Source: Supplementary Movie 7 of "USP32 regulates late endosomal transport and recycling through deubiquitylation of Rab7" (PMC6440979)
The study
The authors use siRNA depletion, live imaging and biochemistry in human cell lines to ask how enzymes that remove ubiquitin affect late endosomes and their exchange of membrane with the trans-Golgi network (TGN).

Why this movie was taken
It is a comparison condition for live films of the TGN and acidic organelles in control and USP32-depleted cells. Here human melanoma MelJuSo cells are depleted by siRNA of USP8, another deubiquitylating enzyme, previously implicated in late endosome-to-TGN traffic. The cells stably express TGN46-GFP (green, TGN-derived membranes); Lysotracker DeepRed (magenta) labels acidified compartments. Single panel, live confocal imaging, 5 s per frame, 100 frames in the file, no printed clock. Dashed white lines mark cell boundaries and nuclei as drawn on the first time point; they do not follow later movement. Scale bar 10 µm.

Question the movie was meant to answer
In cells depleted of USP8, what do TGN46-GFP membranes and acidic compartments look like, how do they move, and how do they relate to each other over time?

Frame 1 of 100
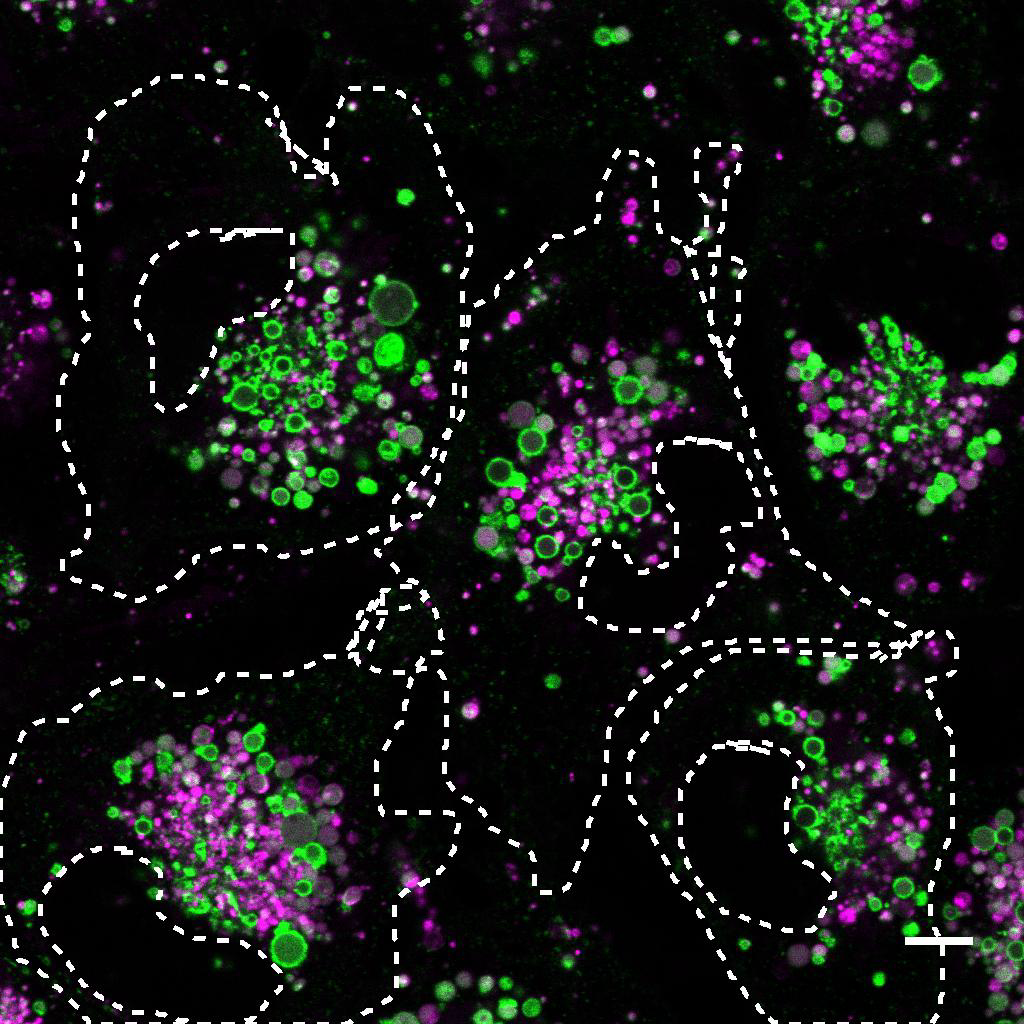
In these melanoma cells, TGN membranes and acidic endolysosomes share a crowded territory beside the nucleus, and after USP8 depletion much of the TGN46 pool sits on swollen vacuoles. TGN46 normally cycles from the TGN to the cell surface and back through endosomes, while V-ATPase acidifies maturing endosomes and lysosomes, where Lysotracker accumulates. USP8 is known from other work to remove ubiquitin from endosomal cargo and to stabilise ESCRT-0, and human cells lacking it enlarge their early endosomes (PMC11584181), so its loss could unbalance recycling, retrieval and degradation.

The compartments remain polarised: most pack into the hollow of the kidney-shaped nuclei, probably around the centrosome and held by dynein, with only scattered vesicles in the periphery. Short TGN46-positive tubules and fragments persist at the core of several clusters, but TGN46 also outlines round vacuoles, many 2–4 µm across and the largest about 6.5 µm. Most of these have little Lysotracker in their lumen, so they are probably weakly acidic. Other organelles carry both signals throughout, suggesting mixed identity or TGN46 taken into the lumen, although stacked organelles could also overlap optically. Small, strongly acidic vesicles crowd between them.

The study's control film (Movie 3) looks different: TGN46 forms one compact ribbon beside each nucleus, acidic vesicles surround it, and TGN46-lined vacuoles are scarce. Vacuolation therefore goes with USP8 depletion, although one field per condition cannot exclude other causes. What the movie can test is whether these populations move, touch or exchange membrane.

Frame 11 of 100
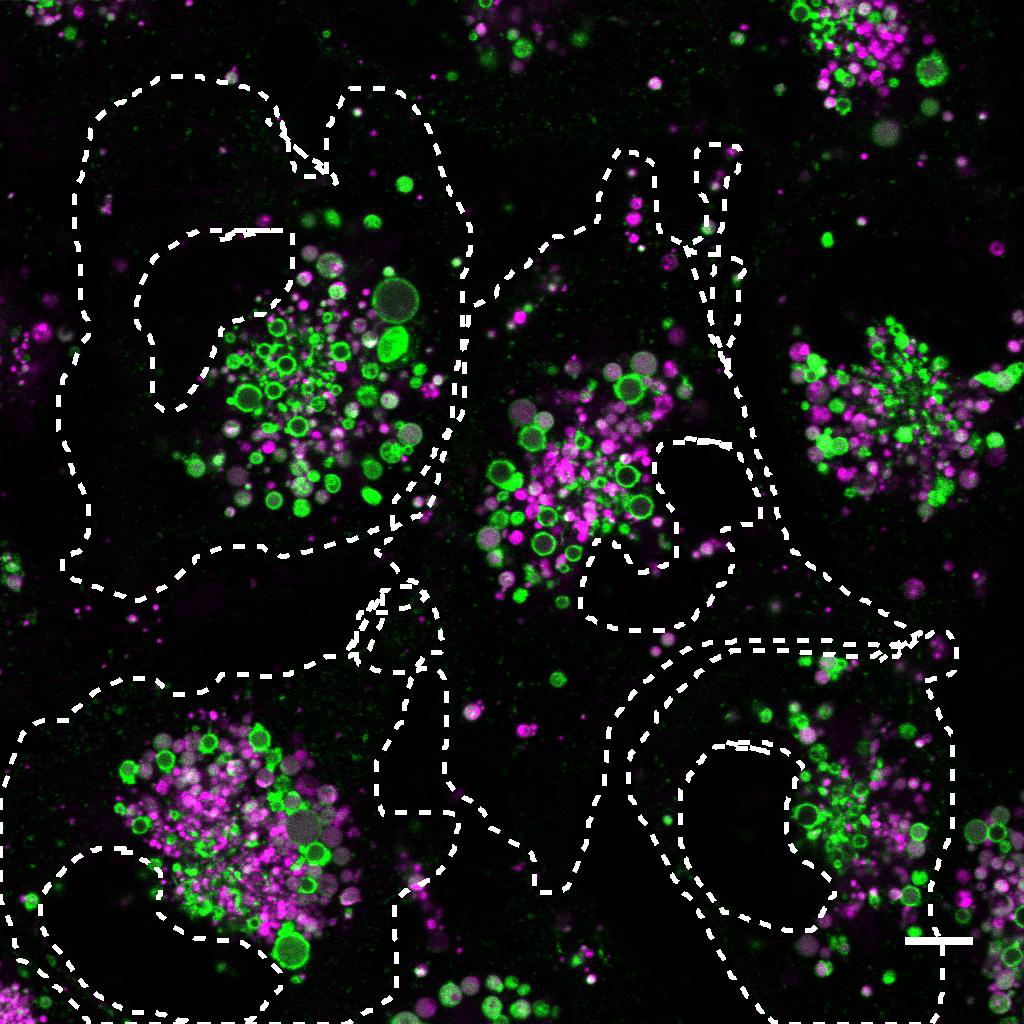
Over these 50 s the organelles behave as two mobility classes: the swollen TGN46 vacuoles are nearly stationary, while some smaller acidic organelles still travel. Large vacuoles shift by about a micrometre or less and keep their size, so no rapid swelling is under way. Their bulk and crowding probably restrain them.

In the central cell, a cluster of acidic vesicles beside the nucleus moves inward about 7 µm in the first 35 s, at roughly 0.2 µm/s, then slows abruptly as it enters the narrow waist of the kidney-shaped nucleus. Its loose rosette stretches as it goes. Directed travel in that direction suggests dynein pulling on microtubules, so USP8 depletion has not abolished endolysosome transport.

In the lower-right cell, TGN46 vacuoles and a dual-labelled organelle regroup near the nuclear tip. One clear TGN46 ring there blurs into a dim disc within about 15 s and stays in nearly the same place, so its equator has left the focal plane rather than its membrane having fused or been lost. Contacts between its neighbours are visible; fusion is not.

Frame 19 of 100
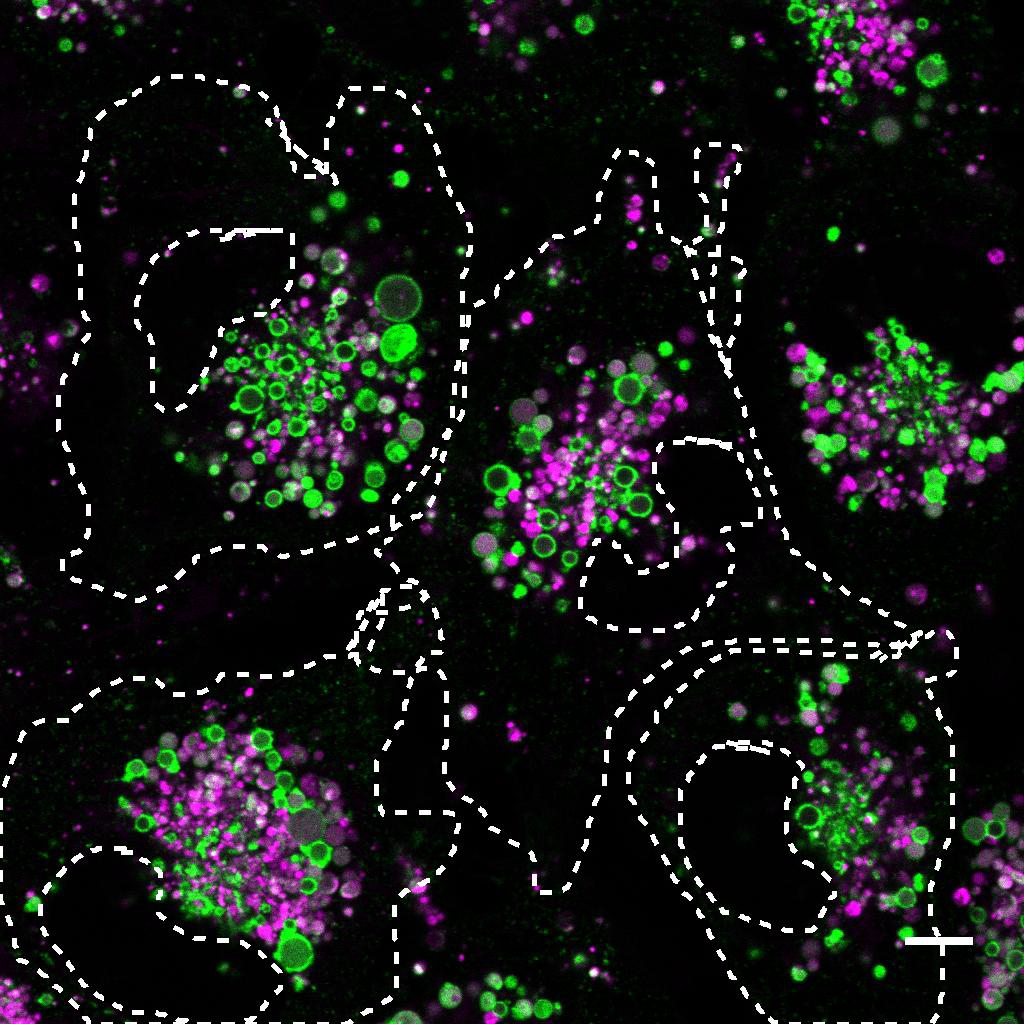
The USP8-depleted cells keep their perinuclear organisation, with slow local regrouping of endolysosomes rather than wholesale exchange between compartments. In the central cell, the acidic rosette that seemed to have stalled at the nuclear margin was only slowed: it creeps on roughly 3 µm toward the nuclear hollow in 40 s, about 0.07 µm/s, and its stretched form becomes more compact. Dynein is probably still pulling, against drag from crowding or tethers.

In the upper-left cell, a bright elongated TGN46 body beside the largest vacuole rounds up. Relaxing membrane or its rotation in the optical section could explain this; the two stay separate, so there is no fusion. In the lower-right cell, a TGN46 ring and dual-labelled organelles lie in contact near the nuclear tip, yet remain distinct.

A few peripheral organelles appear or vanish, probably by crossing the focal plane. Lysotracker does not visibly fill the large TGN46-ringed vacuoles, arguing against rapid acidification or fusion with lysosomes on this timescale.

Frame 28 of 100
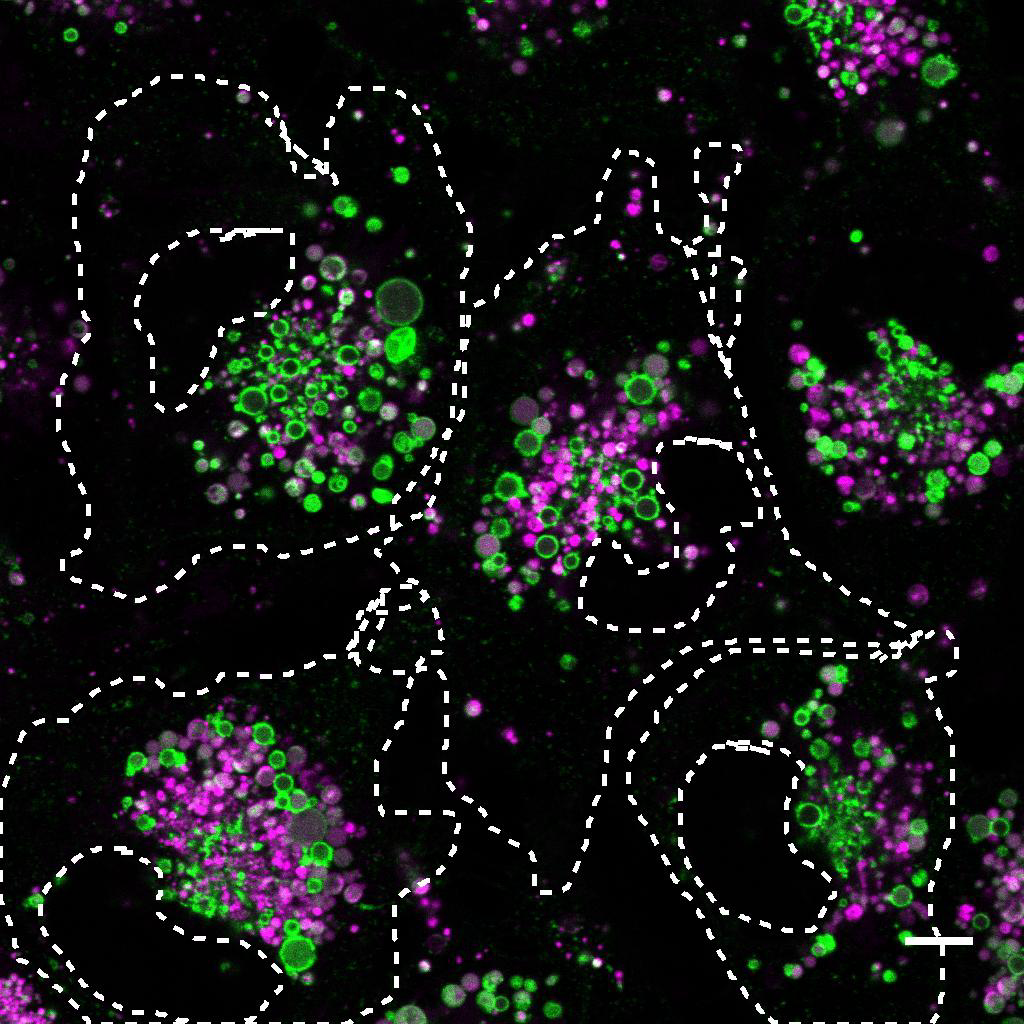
The TGN46 vacuoles and acidic organelles keep separate identities and mostly jostle within the perinuclear cluster, moving more as neighbours than as individuals. In the central cell, a TGN46-ringed vacuole and the dual-labelled vacuole touching it shift together by about 1.7 µm over 45 s, each keeping its outline. Their shared motion suggests tethering or drag through a common, crowded cytoplasm. In the upper-left cell, several organelles at the outer rim move outward by a similar distance, while TGN46 rings deeper in the cluster shift only about 0.5 µm, so confinement is probably loosest at the edge.

The bright TGN46 body beside the largest vacuole becomes elongated again. This weakens simple relaxation of its membrane as the reason it rounded up earlier; a flexible body turning or tilting through the focal plane fits better.

The largest vacuoles hold their size and gain no obvious Lysotracker signal. Persistent contact therefore still has not led to visible fusion.

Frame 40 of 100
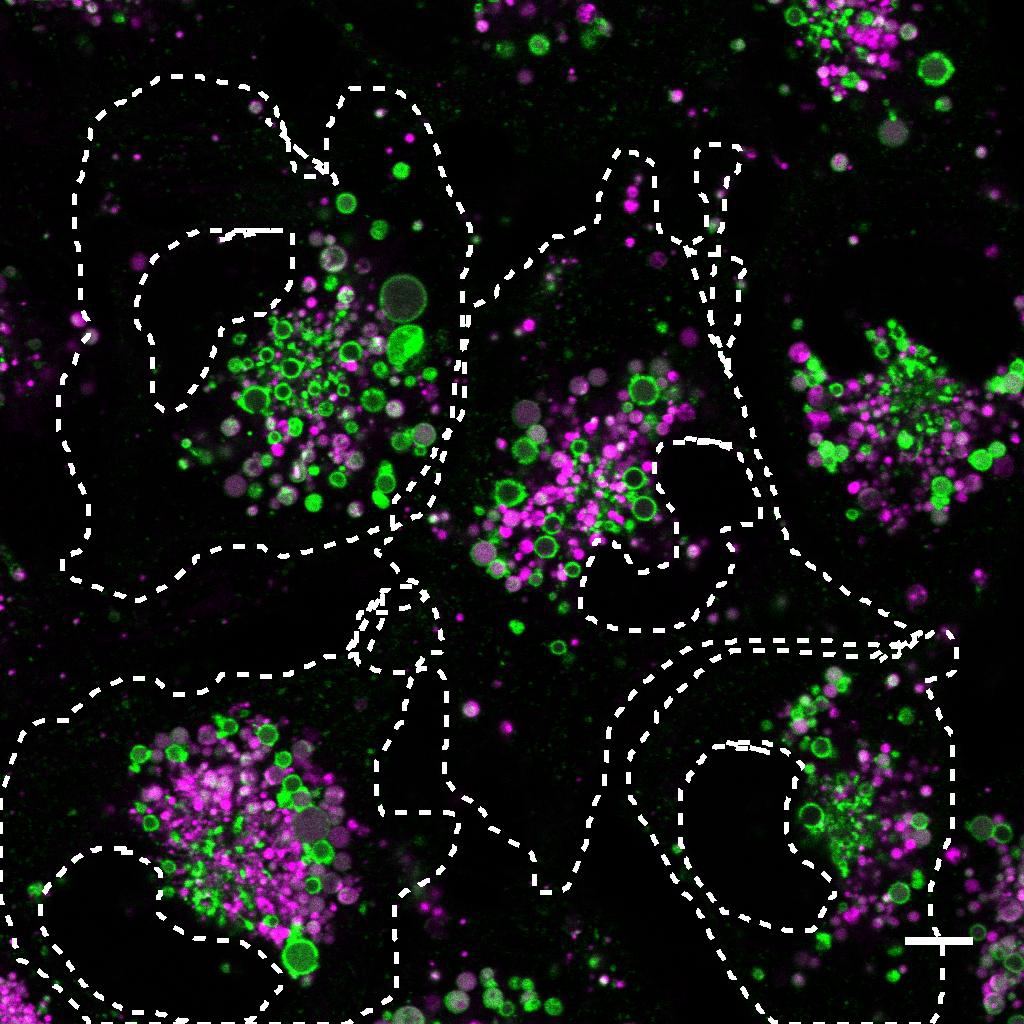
TGN46 membranes now make a new contact with one another, yet the organelles still do not visibly merge. At the lower rim of the upper-left cell's cluster, a TGN46 vacuole that carries a bright cap of membrane on one side and a smaller, TGN46-filled body start about 1.5 µm apart, touch by about 175 s and stay pressed into a snowman-like pair. That is compatible with tethering or a slow approach to homotypic fusion, but the constriction between them persists.

The bright TGN46 body beside the largest vacuole spreads into a broader profile with a dimmer interior seam. It may therefore be folded or closely packed membrane rather than the single flexible body suggested earlier; turning through the focal plane could still alter its outline.

Elsewhere, the USP8-depleted cells hold a near steady state. Large TGN46 vacuoles mostly shift by about 1 µm or less in 60 s, while small organelles near the lower-right cell's nuclear tip regroup more freely. The largest vacuole keeps its size and gains no lasting Lysotracker signal, so stable separation from acidic compartments continues.

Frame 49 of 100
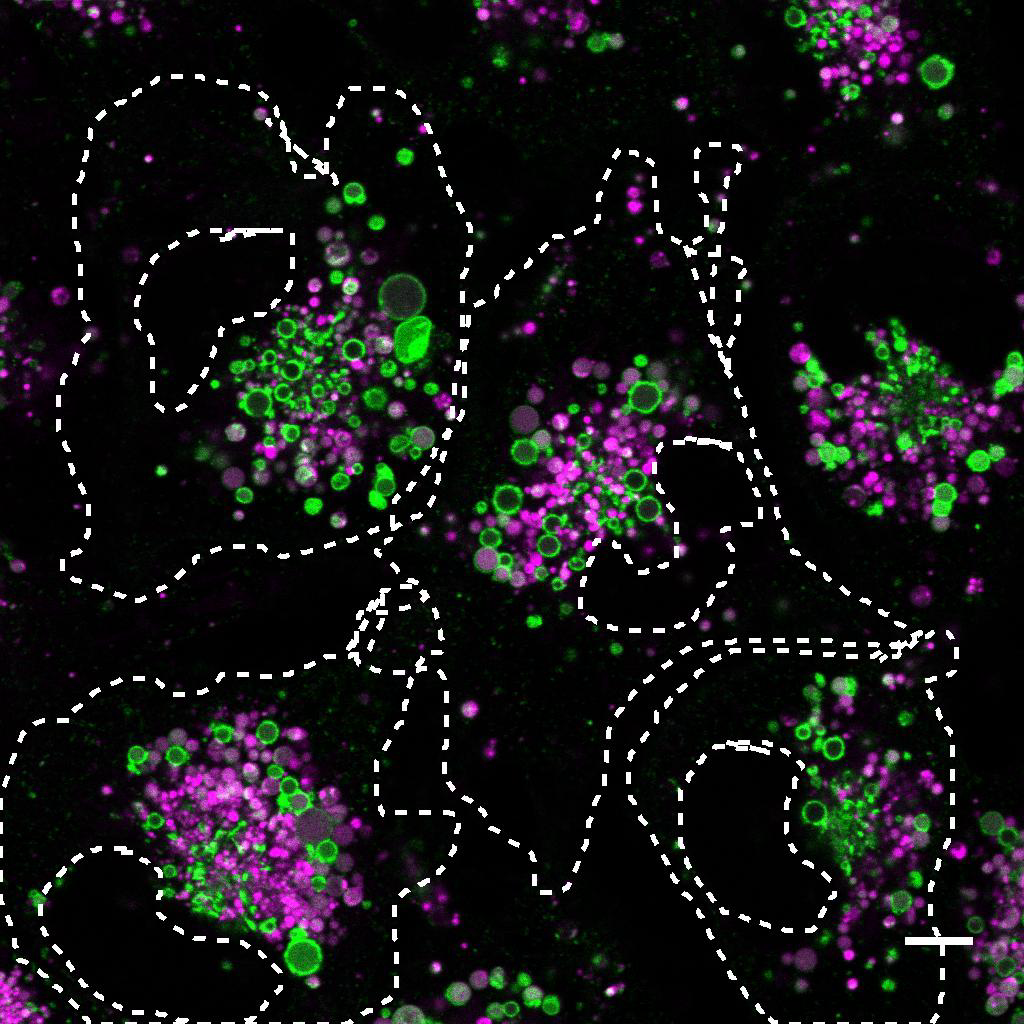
The TGN46 membranes keep jostling and making contact without merging, and the outermost organelles have the most freedom to move. In the upper-left cell, TGN46 organelles strung out beyond the nucleus drift about 2 µm toward the cell edge over 45 s, while rings deep in the cluster shift by less than 1 µm. At about 0.04 µm/s, this is far slower than free motor-driven runs, so shared cytoplasmic drift or kinesin pulling against tethers are both possible.

The TGN46-rich body beside the largest vacuole lengthens again, now abutting it, and still has a dimmer, uneven interior. This favours folded or packed membrane, but the two outlines remain distinct. The snowman-like pair also keeps its constriction after 45 s more, so stable tethering now looks likelier than imminent homotypic fusion.

A dim, dual-labelled vacuole below the upper-right cluster fades, probably by leaving the focal plane, although loss of acidity alone would not explain the weaker TGN46. The largest TGN46 vacuoles neither swell nor gain Lysotracker.

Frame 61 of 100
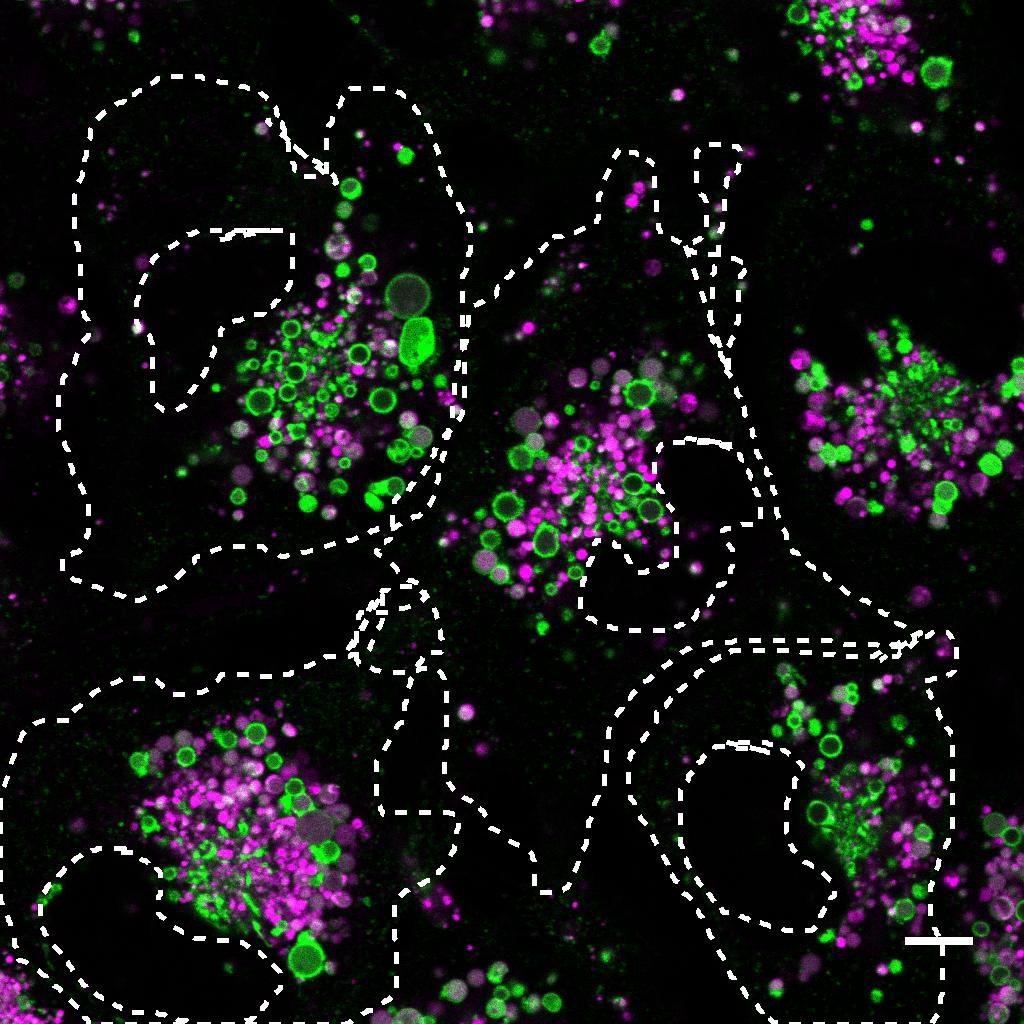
Two TGN46 vacuoles almost certainly fuse, the first clear merger seen in these clusters. On the lower side of the central cell's cluster, two touching TGN46 rings, about 3.5 and 3 µm wide, keep a wall between them until 290 s. By the next 5 s step the wall has gone and one hourglass-like oval, roughly 3.5 by 5.5 µm, lies in their place; 5 s later it has already shortened to about 4 by 5 µm. The lumen seen in section, about 7 µm², equals the sum of the two earlier lumens. A lost wall, a conserved section and immediate rounding fit homotypic fusion better than a focus change, which is not fully excluded in one plane. The faint Lysotracker level of the lumen does not rise, so nothing here indicates fusion with a lysosome.

Elsewhere, contact still does not mean merging. In the upper-left cell, the snowman-like pair pivots but its lobes remain distinct, which fits a flexible tether, and the largest vacuole and its bright TGN46 neighbour stay separate. A crisp ring emerging nearby probably reflects a vacuole's equator entering focus, since a dimmer disc occupied that place before. Deep rings still shift only about a micrometre.

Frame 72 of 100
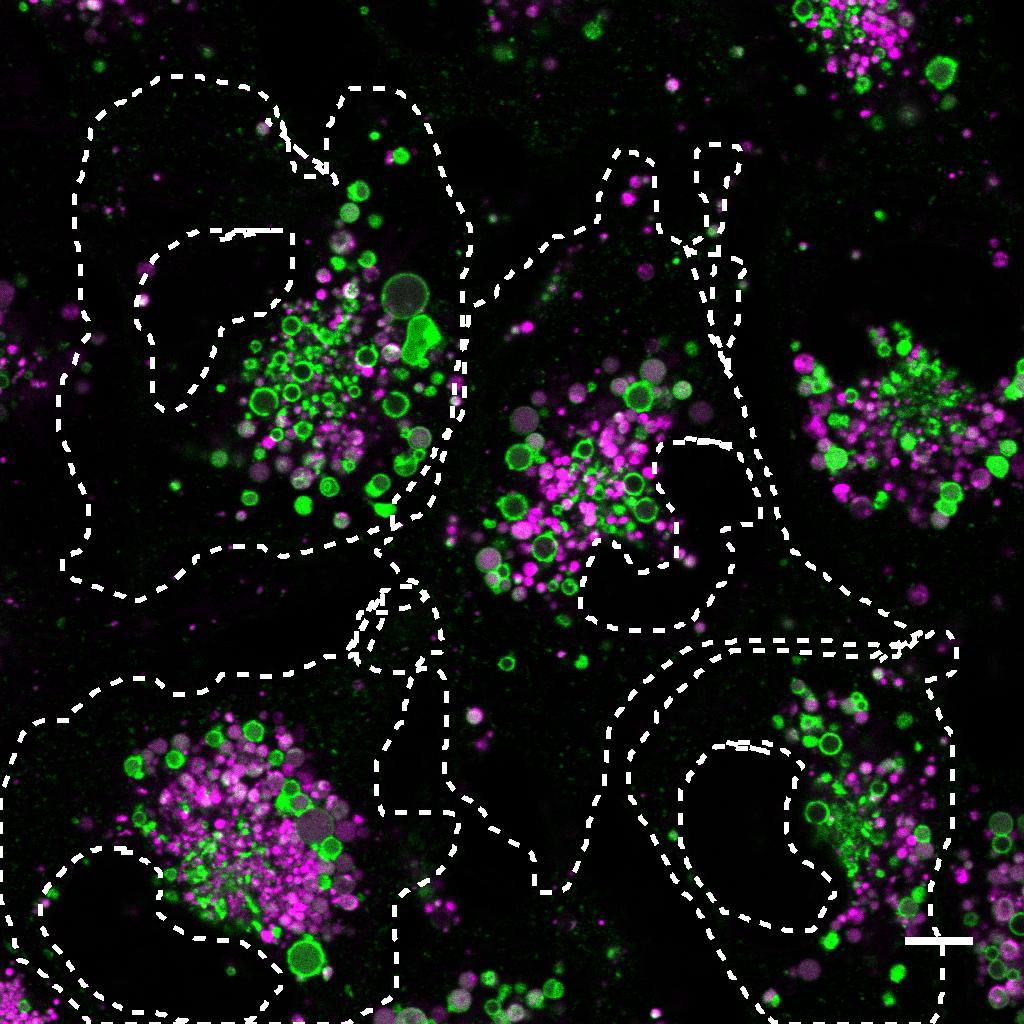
TGN46 organelles fuse again while smaller ones still leave the perinuclear cluster, so USP8 depletion has frozen neither process. In the unoutlined cell to the right, two TGN46-dense bodies that have been pressed together since the start lose the notch between them within one 5 s step, at about 335 s, and round into a single body about 4 µm long over the next 10–20 s. The acidic neighbours touching them stay put and unmixed, so this is probably a second homotypic merger, with a shift in focus the main alternative. In the central cell, the earlier fusion product becomes nearly round and the smaller ring does not reappear, as joined membrane relaxing toward a sphere should.

Below the central cell's cluster, a bright TGN46 organelle travels about 5 µm outward in the first 20 s, then wanders back and forth. The outward move suggests kinesin, and the later wandering suggests opposing motors or a loose grip on the microtubule.

In the upper-left cell, a gap opens between the snowman-like pair, so their tether was probably reversible. The packed TGN46 body extends a side lobe and carries a small TGN46 ring at the end away from the largest vacuole, either docked or budding; both large neighbours stay distinct.

